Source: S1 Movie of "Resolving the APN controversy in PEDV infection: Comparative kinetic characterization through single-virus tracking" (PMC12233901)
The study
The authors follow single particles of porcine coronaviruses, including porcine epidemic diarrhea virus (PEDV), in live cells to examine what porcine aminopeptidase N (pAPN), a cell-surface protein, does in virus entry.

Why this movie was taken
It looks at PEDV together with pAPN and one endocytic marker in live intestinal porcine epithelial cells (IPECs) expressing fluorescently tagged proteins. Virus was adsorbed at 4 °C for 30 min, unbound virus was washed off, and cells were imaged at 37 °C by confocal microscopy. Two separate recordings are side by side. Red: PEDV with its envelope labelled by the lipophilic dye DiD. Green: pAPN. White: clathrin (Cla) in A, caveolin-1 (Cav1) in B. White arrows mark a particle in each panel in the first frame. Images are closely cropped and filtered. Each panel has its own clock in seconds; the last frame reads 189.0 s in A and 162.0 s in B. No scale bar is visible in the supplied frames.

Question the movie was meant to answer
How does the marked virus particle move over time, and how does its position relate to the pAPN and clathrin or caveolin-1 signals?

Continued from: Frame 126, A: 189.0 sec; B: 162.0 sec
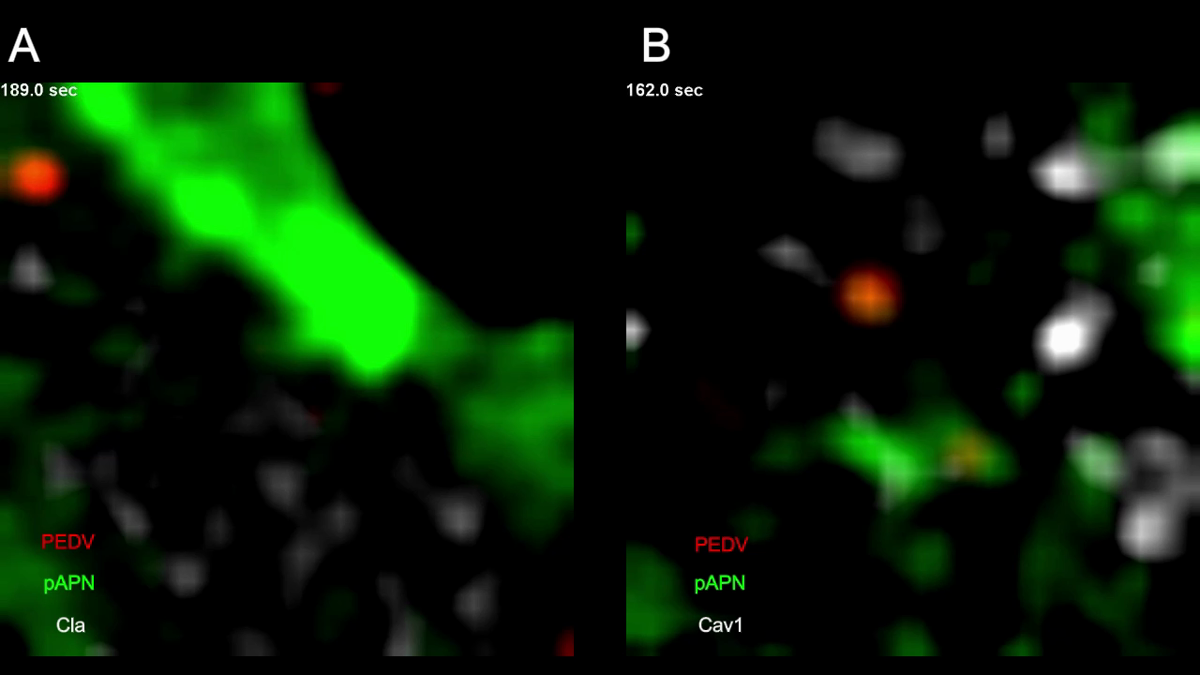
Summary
PEDV virions bound in the cold to pAPN-bearing cells moved from confinement to longer runs after warming. In the clathrin cell, the marked virion overlapped clathrin strongly at 0–4.5 s and lost most of it by 13.5–22.5 s. Short steps and pauses followed, with only weak or partial clathrin contacts. It probably jumped between 126.0 and 130.5 s onto or beside a faint DiD spot, although a focus change could look similar. The particle followed afterwards kept mostly pAPN-positive and ran along the pAPN-rich band between 148.5 and 189.0 s.

In the caveolin-1 cell, the virion stayed confined beside or within a pAPN patch for about 100 s. Cav1 overlapped part or all of it in every sample from 68.7 to 108.0 s, and again at 117.8 s after a near-complete gap at 112.9 s. It began travelling at about 103–108 s, with pAPN and Cav1 still on it, lost both by 122.8 s, sped up, and covered about six diameters by 147 s. It then paused and reversed by 162.0 s. Vesicle transport would fit these runs, but surface sliding remains possible.

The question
The movie answers this partly. It shows movement and marker proximity well: confinement first, then directed runs with reversals. Clathrin overlaps the virion at 0.0 s but is absent from its core at 54.0 and 189.0 s, which fits uncoating but also an abortive pit. In earlier PEDV tracking in Vero cells, productive clathrin entry showed slow, restricted movement, then clathrin loss, then faster directed movement, whereas abortive events stayed slow (PMC8092227). Here clathrin loss and the later runs match the first pattern only loosely, because the long runs come more than 100 s later. Cav1 overlap lasts most of about 50 s, then is lost during travel; in that work Cav1 did not fall as virions entered by caveolae, so caveolar entry is neither shown nor excluded. pAPN is present in isolated moving virions at 162.0 s (caveolin-1 cell) and 175.5–189.0 s (clathrin cell), suggesting a shared membrane. It is rarely seen in virions of the paper's SADS-CoV movie, so DiD does not simply bleed into the pAPN channel. Binding, internalisation and route are not shown, and the clathrin-cell virion's identity is uncertain after 126.0 s.

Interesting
1. The caveolin-1-cell virion starts its run while still covered by pAPN and Cav1 (103–118 s) and moves faster after losing both (122.8–142.4 s). Leaving that membrane domain may release a drag, rather than trigger the movement. Confidence is low, from one event. Many tracks, aligned to marker loss, in cells with normal or reduced pAPN would test this.

2. Virions pause, run and reverse, which could mean opposing motors moving a vesicle. Confidence is moderate for the motion pattern and low for motors. Nocodazole or dynein inhibition, microtubule labelling, and an assay for surface-exposed virus during imaging would separate transport from sliding.

3. Cav1 stays with the caveolin-1-cell virion far longer than with the nearly immobile smaller DiD spot, which loses it again within at most about three samples. The virion may engage a Cav1-bearing membrane that the small spot does not. Confidence is low because Cav1 is abundant beside the virion and focus may vary. Faster volumetric imaging, comparison with virus-free pAPN patches, and randomised-position controls over many virions would test it; a second viral label would show whether the small spot is a virion.

